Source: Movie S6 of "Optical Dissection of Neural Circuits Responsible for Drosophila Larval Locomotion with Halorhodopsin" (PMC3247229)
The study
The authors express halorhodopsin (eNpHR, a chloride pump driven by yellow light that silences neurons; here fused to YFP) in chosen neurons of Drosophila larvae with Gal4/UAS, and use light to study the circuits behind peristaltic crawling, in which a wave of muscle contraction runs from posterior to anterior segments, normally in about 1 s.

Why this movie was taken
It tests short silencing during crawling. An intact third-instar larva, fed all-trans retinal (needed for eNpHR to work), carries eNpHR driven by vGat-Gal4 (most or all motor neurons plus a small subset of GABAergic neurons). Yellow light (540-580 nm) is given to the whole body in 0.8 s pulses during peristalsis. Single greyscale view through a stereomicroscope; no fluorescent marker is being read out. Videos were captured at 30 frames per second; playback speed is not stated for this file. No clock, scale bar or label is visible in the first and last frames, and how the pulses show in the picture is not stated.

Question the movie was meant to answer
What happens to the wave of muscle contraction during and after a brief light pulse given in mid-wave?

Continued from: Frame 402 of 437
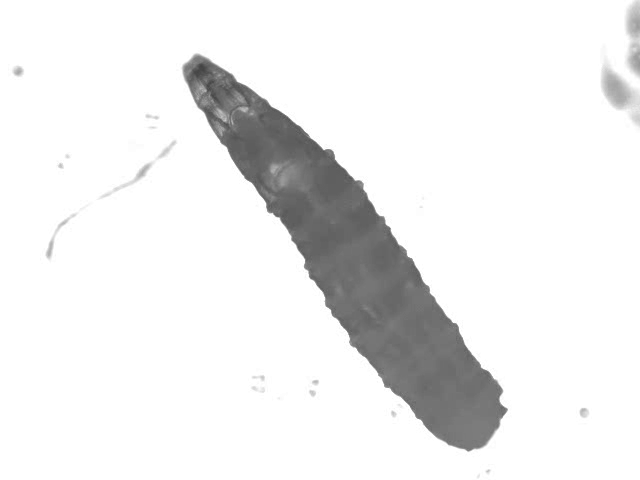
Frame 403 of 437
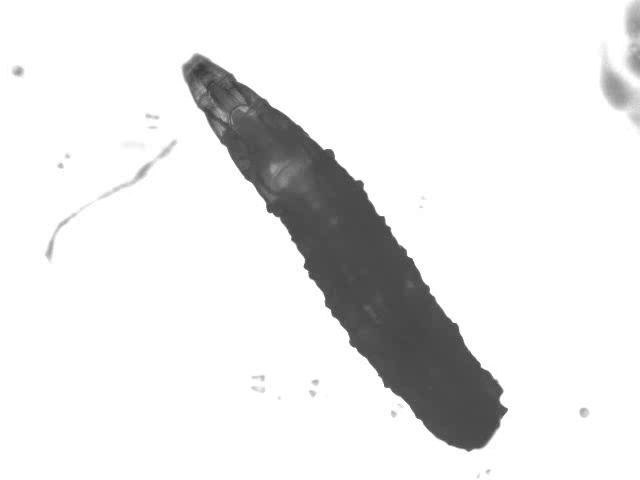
The fourth yellow pulse has probably just ended, so the motor neurons are released from chloride pumping while the body-wall muscles are still slack. The body darkens and the segmental bands vanish within one frame. The light phase spans frames 379 to 402, so all four pulses last 24 frames, or 0.8 s at the capture rate.

The larva itself has not moved: the small, even flank folds, the forward tail and the extended head keep their places, and the flank pockets stay closed. Motor drive has therefore not visibly returned, as expected given the earlier lag of about 0.2 s.

The segments had been flat for roughly 0.4 s before the light ended, so any record of the wave's position must outlast visible contraction. It could lie in central circuits or in stretch receptors sensing the unfinished stride. Motor neurons may also matter directly, since other larval work found that they influence central circuits through gap junctions. A restart in the anterior abdomen would repeat the second pulse's result.

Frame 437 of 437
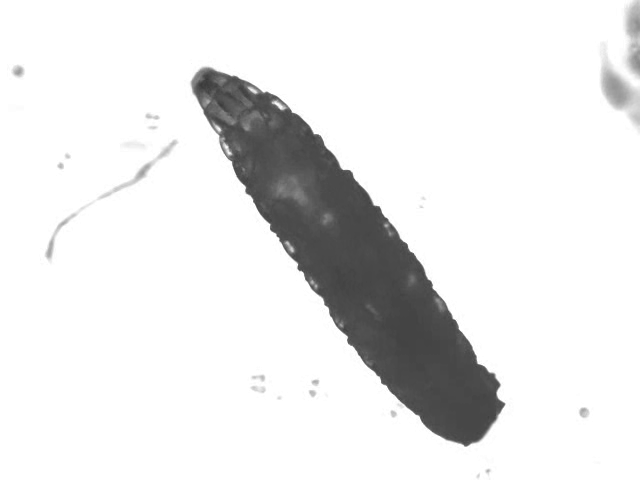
The motor system regains drive in the middle to anterior abdomen, near where the fourth pulse stopped the wave, and sends a slow contraction peak toward the thorax. The body barely shortens for about 0.2 s, as before. Segments then shorten in order: one near mid-body shows a small shortening at about 0.4 s, the next is shortest at about 0.6 s, the next, strongly, at about 0.8 s and the one ahead at about 1 s. That is roughly 0.2 s per segment. Folds behind the peak are drawn headward and settle, while the head and thorax are pulled back toward it. The tail creeps only slightly headward, with no clear new contraction there.

This favours a held position over a tail reset, as after the second pulse. Rebound firing after inhibition or head withdrawal could add to the shortening, but neither alone readily explains its ordered advance. Flank pockets reopen first in the thorax and then in the abdomen without a clear order, again accompanying motor recovery.

The movie ends before the stride is completed. It shows that motor silencing stops the visible wave, and that contraction returns slowly near its stopping point. It cannot tell whether central circuits or sensory feedback hold that position.

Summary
Larval crawling depends on central circuits and sensory feedback recruiting glutamatergic motor neurons from tail to head, so that each segment's muscles shorten in turn. Times assume 30 frames per second, at which each light phase lasts the stated 0.8 s. After a title card, the larva appears at 5.0 s slack and nearly still, much as after later pulses; the 2.0 s pulse spacing suggests an unseen pulse had just ended. A posterior wave then builds. Probable pulses, seen as abrupt body lightening, start at 6.2, 8.2, 10.6 and 12.6 s, with a cut at 10.2 s. During each, the contraction persists briefly and mostly collapses within about 0.3 s, the body slims, and the larva stays nearly still. This fits eNpHR hyperpolarizing motor neurons, stopping glutamate release and letting muscle relax. After each pulse the body widens again, about 0.2 s passes before segments visibly shorten, and the peak then advances at roughly 0.13–0.25 s per segment. About 1.2 s of darkness completes no stride with clear head advance. The movie ends at about 14.6 s with contraction entering the thorax.

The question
The movie answers partly. During light, the answer is clear: the wave stops where it is, its segments relax, and nothing contracts farther forward (frames 186–209, 246–269, 319–342, 379–402). Afterwards, contraction returns slowly at or about one segment ahead of the stopping point and travels forward from there. This holds after two posterior stops, roughly a quarter to 30% of body length from the tail (frames 210–245, 343–378), and after two stops just ahead of mid-body (frames 270–304, 403–437). In all four, no clear contraction starts at the tail. This favours a held position over a tail reset or a rhythm running on at normal speed, suggesting that motor activity or its feedback helps advance the wave. Weak posterior restarts, a slowed rhythm, rebound firing and GABAergic effects remain possible. No light-only or retinal-free control is shown.

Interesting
First, the flank pockets close and the body slims after every light onset, and both reverse with recovery, the pockets usually first in the thorax. They may report body-wall tone and hemolymph pressure. The pattern is clear; its cause is moderately uncertain. Labelled hemolymph, imaged with muscle calcium, could separate tone from fluid flow.

Second, the wave restarts locally but remains slow for over a second. Larvae with eNpHR in motor neurons can contract as a rebound after light [PMC6029800], and another movie of this study shows body-wide contraction after several seconds of light; here the shortening instead passes from segment to segment. Chloride loading, circuit recovery or weak muscle drive could explain the slowness. The slowness is clear, the mechanism a guess. Motor-neuron recordings with chloride imaging, varied pulse lengths and motor-neuron-only expression would help.

Third, during the second and fourth pulses the tail holds while the relaxing body lengthens and the head advances by only about 1% of body length. During the first and third the tail slips back instead, losing about half of its forward gain in the first. Elastic recoil with substrate grip could set which end moves. This is moderately secure. Tracking segments on surfaces of different friction would test it.

